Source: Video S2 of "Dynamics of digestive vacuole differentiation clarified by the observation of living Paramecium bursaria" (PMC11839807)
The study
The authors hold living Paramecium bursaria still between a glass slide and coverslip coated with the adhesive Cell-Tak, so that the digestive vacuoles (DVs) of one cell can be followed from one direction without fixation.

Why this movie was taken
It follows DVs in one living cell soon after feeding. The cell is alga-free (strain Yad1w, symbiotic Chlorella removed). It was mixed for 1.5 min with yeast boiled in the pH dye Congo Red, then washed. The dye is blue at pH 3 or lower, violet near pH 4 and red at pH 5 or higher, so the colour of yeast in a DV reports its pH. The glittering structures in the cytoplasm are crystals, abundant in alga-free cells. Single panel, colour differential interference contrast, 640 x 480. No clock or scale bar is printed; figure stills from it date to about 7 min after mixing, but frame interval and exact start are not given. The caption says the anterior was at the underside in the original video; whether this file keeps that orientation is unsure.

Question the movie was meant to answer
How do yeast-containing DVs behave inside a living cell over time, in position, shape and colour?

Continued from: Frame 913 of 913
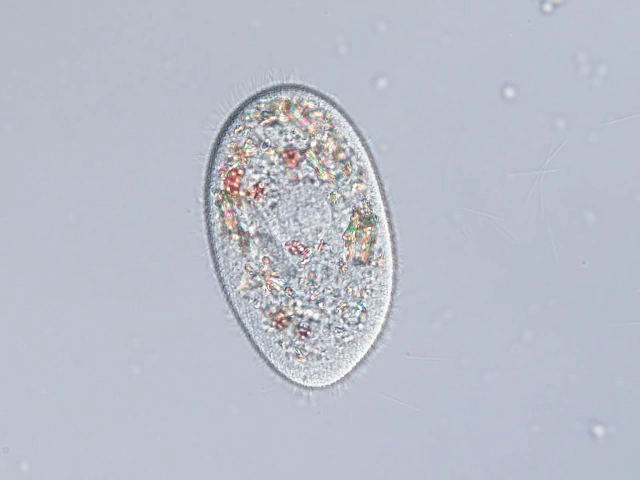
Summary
In *Paramecium*, newly engulfed food sits in digestive vacuoles (DVs) that acidify, receive lysosomal enzymes and travel by cyclosis. Here, yeast from one brief feeding already fill several DVs at frame 1; only frame numbers are available, so elapsed time and speed are unknown. The endoplasm circulates slowly in one closed path around a stationary macronucleus and oral apparatus. The compact DV travels about half a cell length in all: up the oral-side cortex, past the oral-end DV around frames 415–483, then inward around the broad-crystal end (545–913). Across the macronucleus, a pair of DVs descends and rounds the narrower end from about frame 667. The oral-end DV stays put. The large DV creeps more slowly and lengthens by frame 301. Its yeast then form two groups joined by a single file (about 563–607) that parts by about 640: one group stays by the oral band and settles into a smooth oval by 775, while the other moves up the cortex, passing the oral-end DV by frame 913. Dye states differ among DVs, but no pH transition is convincing.

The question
The movie answers this partly. Position is answered clearly: DVs circulate in one direction but unequally, as frames 1, 181, 415, 723 and 913 show, with the compact DV travelling far and the oral-end DV holding its place. Shape is answered partly: the large DV's yeast lengthen by 301–415 and are in separate groups by 667, but the membrane is not resolved, so division is unproven. Colour is the weakest part. Most DVs stay in the pH 5-or-higher form and one stays violet (about pH 4) throughout; none shows the dye's clear pH 3-or-lower form, which one DV in the paper's companion movie does. The violet DV's leader shades toward violet until about 301, matches it again near 545–607, then turns redder to the end, but focus and nearby crystals could contribute. In other work with algae, *P. bursaria* DVs acidify within about a minute and gain lysosomes, with rising pH, at 2–3 min [PMC11678095]; a movie starting minutes after feeding may simply miss that sequence.

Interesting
The oral-end DV stays still while two other yeast packets pass it (415–483, 875–913). The observation is firm; tethering or sheltered flow is a guess. *P. bursaria* streaming is microtubule-based rather than actin-based, and nocodazole or coverslip pressure arrests it [PMC2131778]. Tracking crystals at several depths, with and without nocodazole, could separate these.

The large DV may have been split by uneven flow (301–775). Confidence is moderate at best: a thinning single-file bridge and a rounded remnant fit pinching, but two adjacent DVs could simply have parted. In other work, algae and yeast bud from *P. bursaria* DVs one cell at a time [PMC11678095]; this separation moves many yeast at once, so it may be a different process. A single yeast-sized body also drifts alone (clearest 637–913), but its origin is not seen. A membrane label with rapid z-stacks would show any neck; slowing cyclosis should reduce splitting if shear drives it.

Two DVs travel together yet usually differ in dye state, least near 301 and most by 913. Each may mature on its own schedule, regardless of surrounding cytoplasm. I am moderately confident of the difference, less so of its cause: age, packing and depth also matter. Ratiometric pH imaging with each DV timed from formation, plus an acidosome marker or proton-pump inhibitor, would test this.

